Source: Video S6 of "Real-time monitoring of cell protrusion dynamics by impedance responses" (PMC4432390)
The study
The authors follow shape changes of cultured cells after growth factor addition, comparing electrical impedance readings of cell populations with live microscopy of single cells, with or without drugs.

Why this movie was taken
It is the microscopy test of a myosin II inhibitor. A human mammary epithelial cell (MCF10A) carries LifeAct-GFP, which labels actin filaments; shown in greyscale, brighter meaning more signal. TIRF microscopy images only a thin layer at the glass (evanescent field 90 nm). Cells were deprived of EGF for 6 h, treated with 100 µM blebbistatin for one hour before stimulation and throughout, then given 5 ng/ml EGF at t = 0. Single panel, one image every 20 s, printed clock from -60 s to 1120 s. Scale bar 10 µm.

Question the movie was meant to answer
With myosin II inhibited, how do the cell's edge, its area on the glass and its actin signal behave before and after EGF is added?

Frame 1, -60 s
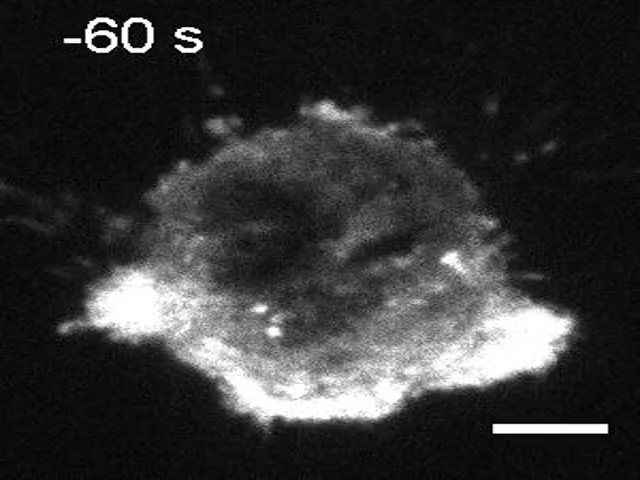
This MCF10A cell spreads by balancing two actin systems. At its edge, Arp2/3-branched filaments polymerise against the membrane and push out lamellipodia, while behind them myosin II normally pulls on filaments, bundling them into stress fibres and drawing the edge back. EGF, through its receptor, PI3K and Rac, is known to boost the pushing side in epithelial cells. Here blebbistatin has held myosin II inhibited for about an hour, so the experiment asks whether EGF can still drive protrusion, and how the edge behaves, when contraction is weak.

Now, a minute before EGF, the cell is starved but not uniform. LifeAct is concentrated along one side, in a broad band and two dense corner lobes, suggesting actin-rich lamellipodia or ruffles close to the glass; a single frame cannot show whether they are advancing. The opposite margin carries only a thin, patchy actin rim. The cell's base has diffuse actin with a few bright foci and no clear long stress fibres, as expected with myosin II blocked, though EGF starvation could contribute. Faint strands and spots beyond the margin are probably retraction fibres or remnants left on the substrate, or thin processes. Because TIRF sees only the adherent layer, the dim centre may be actin-poor or lifted slightly off the glass.

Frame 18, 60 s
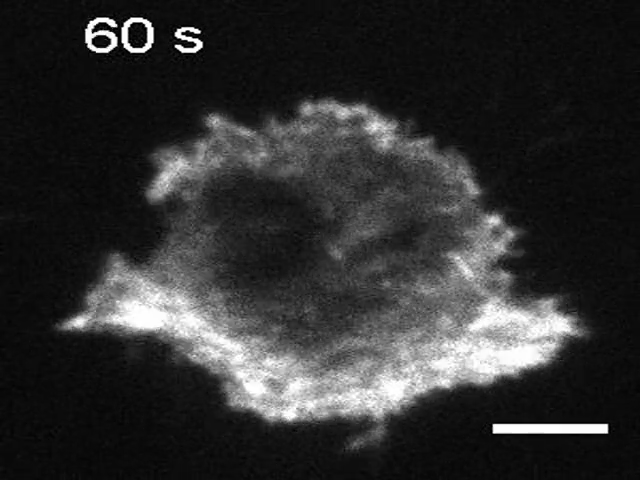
Within a minute of EGF, the cell starts assembling actin around the margin that was thin and quiet, so full myosin II activity does not seem to be needed to begin the response. The outline barely moved before EGF. By 20 s, LifeAct shows beads and short spikes along that rim, and by 60 s these form a thicker, ragged band, probably Rac- and Arp2/3-driven nucleation at many sites. A small process also emerges from the actin-rich side by 40 s.

Meanwhile the dense lobes and the base dim, one lobe thinning into a pointed flap, and the bright foci under the base, already weakening before EGF, are nearly gone. Since the rim brightens as they fade, bleaching alone cannot explain this; actin may be redistributing, or the base may be lifting, though focus shifted as EGF was added. The flank between that lobe and the new rim loses about 1.5 µm between 20 and 60 s, by retracting or by rising off the glass. Gain and loss roughly cancel, so area has not yet grown.

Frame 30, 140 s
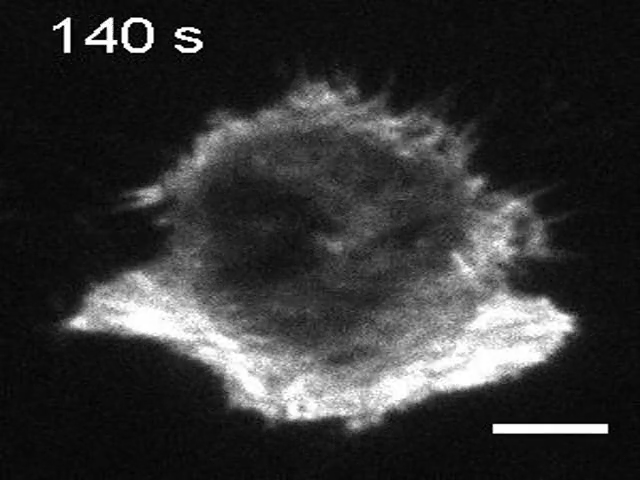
The cell is now spreading on the previously quiet side: nearly the whole rim moves outward by 1-2 µm between 80 and 140 s, mixing small lamellipodial lobes with filopodia-like spikes, and the area on the glass rises by about 6%. The clearest gain is on the flank beside one dense lobe, where a ragged tongue of actin advances about 3 µm, mostly by 100 s, and then extends thin spikes. Along the rest of this rim, spikes multiply from about 100 s and notches fill in, so separate nucleation sites are merging into one band. Formins or Ena/VASP probably elongate the spikes while Arp2/3 fills between them.

By 140 s the tongue and nearby rim contain actin-poor gaps enclosed by brighter arcs, probably membrane lifted or ruffled out of the TIRF layer. In fibroblasts, 100 µM blebbistatin turns attached lamellipodia into ruffles (PMC3396643), so weak attachment fits. The opposite band and lobes keep dimming to 100 s, then regain only part of their signal without advancing. The small process there shortens, and the opposite flank stays drawn in.

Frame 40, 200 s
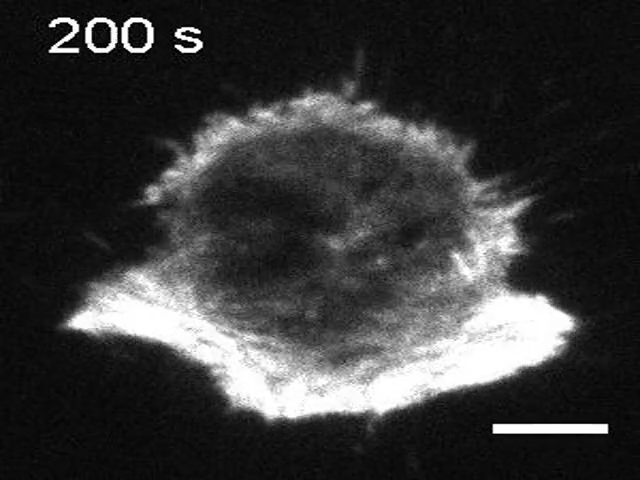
The cell draws back its longest protrusion but keeps most of the ground it has gained. The flank tongue's actin-poor loop collapses by 160 s into two spike-like arms, and its tip then retreats, losing roughly 2 µm of its recent 3 µm gain. The rest of the rim loses most of its spikes and flattens into a compact beaded band by 200 s, with one long spike left, yet its edge holds the 1-2 µm won earlier. Area falls by only about 1% from its high at 160 s, so spikes and the tongue turn over while the broad margin stays. The short bundle at the tongue's base stays put, perhaps anchored by an adhesion; faint streaks beyond the margin may be retraction fibres or filopodia.

Membrane tension and filament disassembly could pull a weakly attached tongue back without myosin II. Residual activity is also possible, because blebbistatin precipitates at such doses and degrades under blue light (PMC4886532).

The opposite band and lobes brighten, many parts to display saturation, without advancing. The centre brightens less, so actin there is probably accumulating or settling closer to the glass.

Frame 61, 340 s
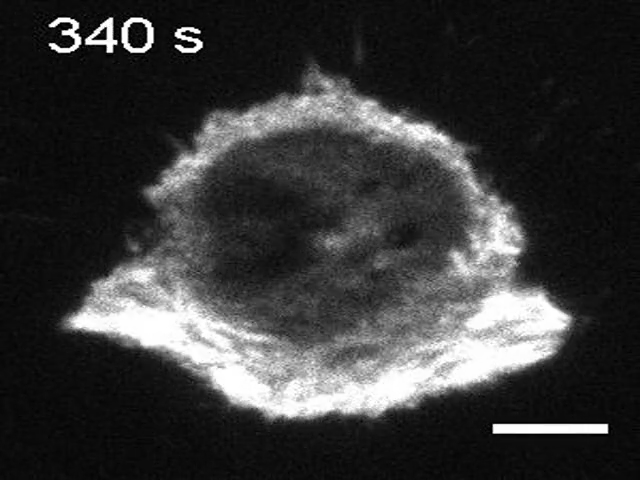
The cell trades its spiky edge for a smoother, continuous actin margin on the newly active side, so it has stopped withdrawing there but still spreads little. On the flank, the long spikes shorten and disappear between 220 and 260 s, while the edge between them holds and the notch beside the tongue fills, leaving a rounded lobe by 300 s. This suggests that branched, Arp2/3-type assembly now outweighs spike elongation. The short bundle at the lobe's base still has not moved, supporting an adhesion anchor. Farther along, the rim thickens slightly and its apex pushes out a pointed flap, about 2 µm, mostly after 280 s. The opposite flank, drawn in until now, begins to refill with weak actin and small patches.

The dense band and lobes lose some of their saturated signal between 220 and 300 s and resolve into strands parallel to the edge, which hardly moves. As the rim does not dim, bleaching alone is unlikely. Much of that signal returns at 320 s, when the image sharpens everywhere, so contact or focus accounts for part of the change. The strands could be ruffle folds or residual bundles that survive blebbistatin.

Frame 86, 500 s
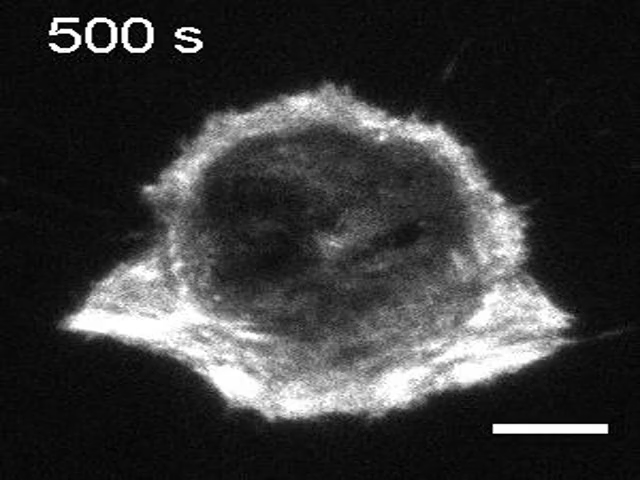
The cell keeps remodelling its edge while gaining little ground, so assembly and loss of protrusions are now nearly balanced. The apex flap loses its point by 380 s, leaving a blunter edge. The neighbouring shoulder bulges out about 1 µm by 380 s and extends thin spikes around 440-460 s, which are gone by 500 s while the shoulder holds. Branched actin beneath it is probably better anchored than the spikes. On the flank, the rounded lobe persists and the cleft separating it from the dense corner fills with weakly labelled edge by 500 s, joining two protrusive zones. The short basal bundle stays in place but fades, perhaps as its adhesion turns over. On the opposite flank, a thin, beaded actin line forms from about 420 s and joins the rim to the other dense lobe.

The dense band thins steadily and shows its strands more clearly, and the lobe beside the cleft dims mainly after 460 s, whereas the other lobe brightens until about 420 s. Outer edges barely move and detail stays sharp, so local disassembly or lifting is more likely than retraction or defocus. A fine process about 5 µm long appears at the cleft-side corner by 500 s, probably a filopodium.

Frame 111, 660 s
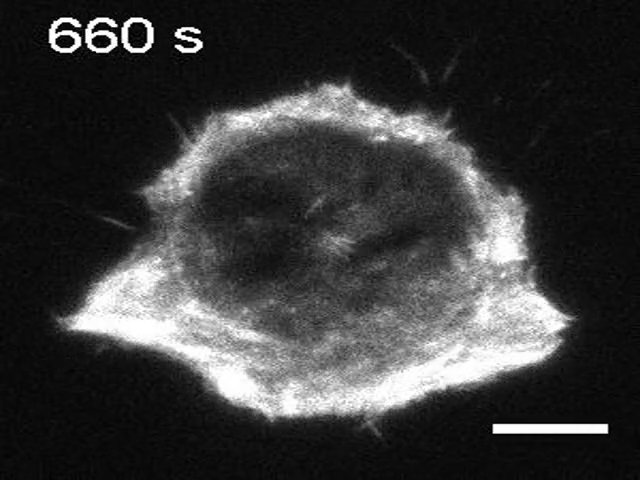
The cell still turns its edge over with only slow spreading, and actin gathers in one protrusion rather than around the whole margin. On the flank, LifeAct concentrates in the rounded lobe from about 580 s, and the lobe becomes compact and square-ended with almost no advance. The rest of the rim keeps nearly the same signal. The weakly labelled edge bridging the lobe to the dense corner persists and carries tiny spikes, so assembly there is probably continuing, and the concave opposite flank moves out slightly, giving about 2% more area. The corner's fine process shortens and is gone by 660 s, while other spikes appear at the shoulder and below the dense band, as expected of filopodial turnover.

The dense band dips slightly near 560 s and then stays at its thinned level, its strands blurring together along a smooth edge; a small brightening at 660 s affects most of the cell and need not mean regrowth. A short bundle stands out inside the flank-side corner from about 540 s. Some streaks beyond the margin newly appear or brighten, so filopodia probably touch the glass there with their bases above the TIRF layer.

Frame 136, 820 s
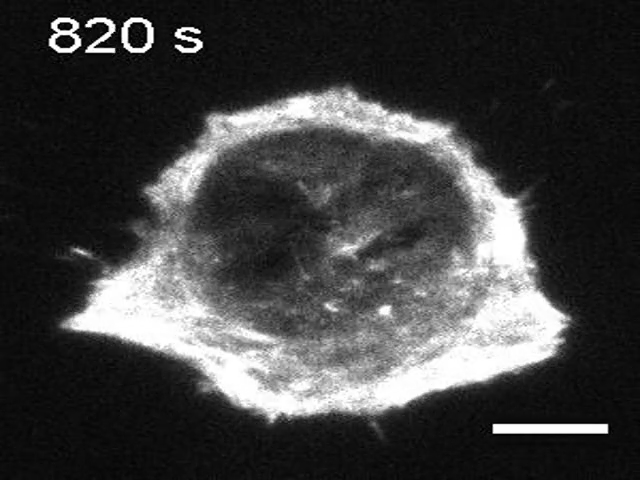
The cell holds its outline while actin builds up in the flank lobe, so local assembly is probably thickening the network without outpacing membrane tension or actin's rearward flow. LifeAct rises in this lobe from about 720 s and in the neighbouring corner from 760 s, whereas the rest of the rim does not change until 800 s. The whole margin then brightens in one step by 820 s. As fine detail sharpens in the same step after blurring from 740 s, better focus or closer contact probably explains much of it, and it is weak evidence for consolidation around the cell. The weak bridge between lobe and dense corner fills in, and the opposite flank's notch gains some actin.

Bright actin foci return under the base, toward the dense band, from about 720 s and are more numerous by 820 s; foci this bright were last seen before EGF. One stays in place for roughly 100 s, longer than most endocytic actin bursts, so podosome-like contacts are possible, though nothing here identifies them.

At the shoulder, long spikes join the edge at 700-720 s; by 760 s one shows only its outer part, which then fades. This supports filopodia that touch the glass beyond their bases.

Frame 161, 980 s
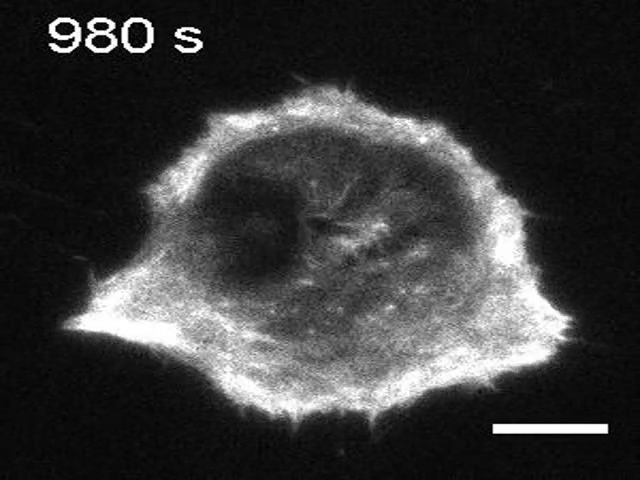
The cell keeps its outline and stays in balanced turnover, now shown mostly by filopodia and by actin under its base. Fine spikes multiply along the outer edge of the dense band from about 880 s, and a long curved one sweeps beside the flank-side corner at 900-920 s and is gone by 980 s. Formins or Ena/VASP are probably elongating them without full myosin II activity. The opposite notch loses its small projections and stays weakly labelled.

Under the base, the brightest focus holds its place until 880 s, about 160 s after it appeared, and fades by 920 s. Smaller foci appear nearby, and most have faded by 980 s, so these are transient assemblies; podosome-like contacts or long-lived endocytic sites both remain possible. The central actin streak frays into a broader patch of short strands, while a rounded dark zone beside it becomes sharper, probably where the base lifts from the glass.

Between 940 and 980 s, signal falls around the whole margin and under the centre together, without retraction. A fall this uniform points to focus, illumination or contact with the glass more than to local loss of actin at the edge.

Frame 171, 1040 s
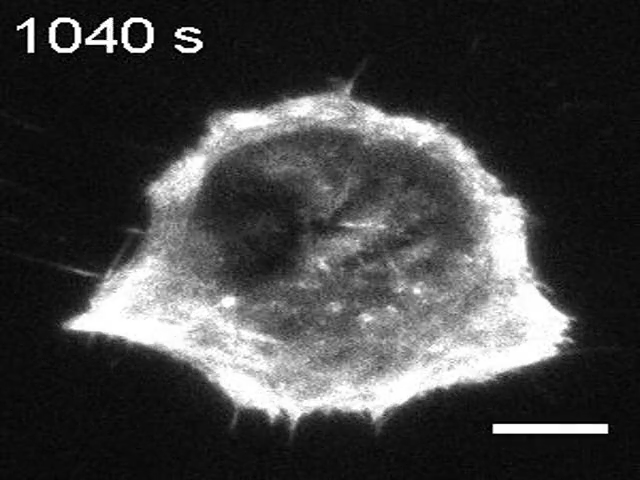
The cell recovers actin signal around its margin without gaining area, so balanced turnover continues about 17 min after EGF despite blebbistatin. LifeAct rises again from 1000 s in the dense band, corners, flank lobe and rim, and parts of them saturate by 1040 s. Bleaching therefore cannot account for the dip at 980 s; since the centre recovers in step, a change in contact, focus or illumination is the simplest reading.

Filopodia become more prominent again. Spikes below the dense band persist and some lengthen, one at the apex reaches about 3 µm, and fine processes appear beside the corner on the opposite flank, one spanning its concave edge. A streak roughly 8 µm long beyond that flank becomes clear within 20 s, faster than filopodia usually grow, so an existing process probably settled onto the glass.

Under the base, one focus near the opposite flank's corner is distinct by 1000 s and stays bright in place through 1040 s while others emerge, compatible with podosome-like contacts or long-lived endocytic actin. Part of the frayed central patch sharpens into a thin, straight bundle by 1020 s, perhaps formed by crosslinkers with little myosin pull.

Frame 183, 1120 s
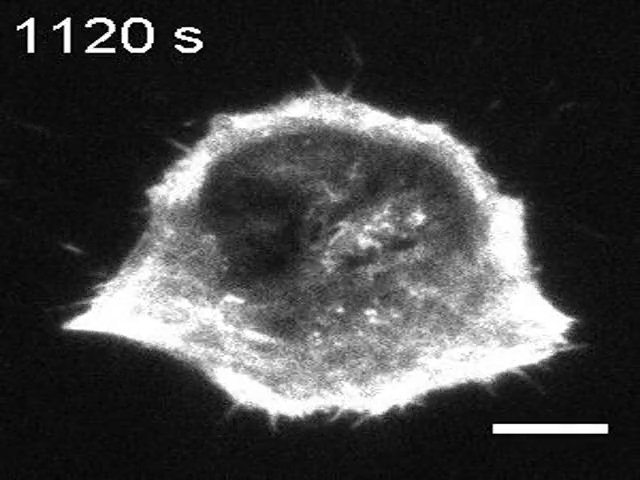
The cell holds its outline while it reorganises actin under its base, so it ends the movie in turnover rather than net spreading. The thin central bundle brightens at 1060 s, then gives way within 20 s to a cluster of bright patches, which peaks near 1100 s and breaks into short curved strands by 1120 s. The bundle was therefore short-lived. The margin does not brighten in step, making a focus change alone unlikely; local branched nucleation, endocytic actin or the base settling onto the glass could produce the cluster. The focus near the corner on the opposite flank loses its compact shape by 1100 s, after about 100 s, and a wider patch occupies its place.

Filopodia keep turning over below the dense band, and the long streak beyond the opposite flank shrinks to a detached fragment. That flank itself carries about twice the LifeAct signal it had a minute after EGF, the slow refilling of its notch.

With myosin II inhibited, this cell still assembled actin and protruded after EGF. The gain was small, about 9% in area, but it was kept: apart from the early tongue and spikes, the new rim did not retract. One cell cannot show how much blebbistatin caused this.

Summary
The cell's edge depends on actin assembly pushing outward, opposed by membrane tension, filament disassembly and any residual contraction. Before EGF, LifeAct was concentrated in one band and two corner lobes, while the opposite rim was thin and nearly still. Within 20-60 s of EGF, that rim assembled beads and spikes, while the flank opposite the later tongue drew in about 1.5 µm. By 140 s most of the rim had advanced 1-2 µm and a flank tongue about 3 µm. The tongue lost about 2 µm by 200 s and the spikes disappeared by 260 s, but the rest of the rim kept its gain to the end. The margin became smooth and continuous, clefts filled, and the drawn-in flank slowly recovered. Signal in the band and lobes rose and fell, partly through focus or contact; the step at 820 s and the dip at 980 s should not be read as edge assembly and loss. Filopodia peaked at 140-200 s and increased again after 880 s. Actin foci under the base faded after EGF and returned, and a short-lived central bundle was replaced by patches near 1060-1120 s.

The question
The movie answers largely for one cell. Before EGF, the edge was nearly still, though only about a minute was recorded. Afterwards, area rose about 6% by 140-200 s and about 9% by 1120 s, with no sustained net retraction; the corners stayed put. LifeAct in the former quiet rim roughly doubled, and much of that rise had come by 400 s; saturation, focus and membrane height limit this measurement. In the study's movie of EGF without drug, a cell roughly doubled its area by about 360 s, then lost about a quarter of that peak by 1120 s. The blebbistatin cell thus protruded far less and did not show the late retraction, consistent with the authors' caption that myosin contraction is required for lamellipodial retraction. A cell that spreads little has little to withdraw, however, and one cell per condition cannot separate these.

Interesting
1. The cell keeps pointed corners joined by concave edges to the end, suggesting anchored corners and tension without full myosin II activity. The shape is clear; the cause is uncertain, because blebbistatin precipitates at this dose and degrades under blue light (PMC4886532). Image paxillin, cut the edge with a laser, and repeat with a photostable inhibitor such as para-nitroblebbistatin.

2. The new rim stays a few micrometres wide with a sharp inner boundary, yet hardly advances after about 160 s. Assembly may be balanced by rearward flow and disassembly, or poor attachment may limit it: in fibroblasts, blebbistatin turns lamellipodia into unattached ruffles (PMC3396643). I am moderately confident it is near steady state, but flow was not seen. Speckle imaging with paxillin, with and without Arp2/3 inhibition, would test this.

3. Bright actin foci sit under the base before EGF, are nearly gone by 60 s, and return strongly from 720 s, two of them lasting about 100-160 s, followed by larger central patches. They could be podosome-like contacts, endocytic actin or actin on internal membranes. Their fading and return are clear; their identity and link to EGF are not. Co-image TKS5, cortactin and clathrin, test matrix degradation, and include no-EGF controls.

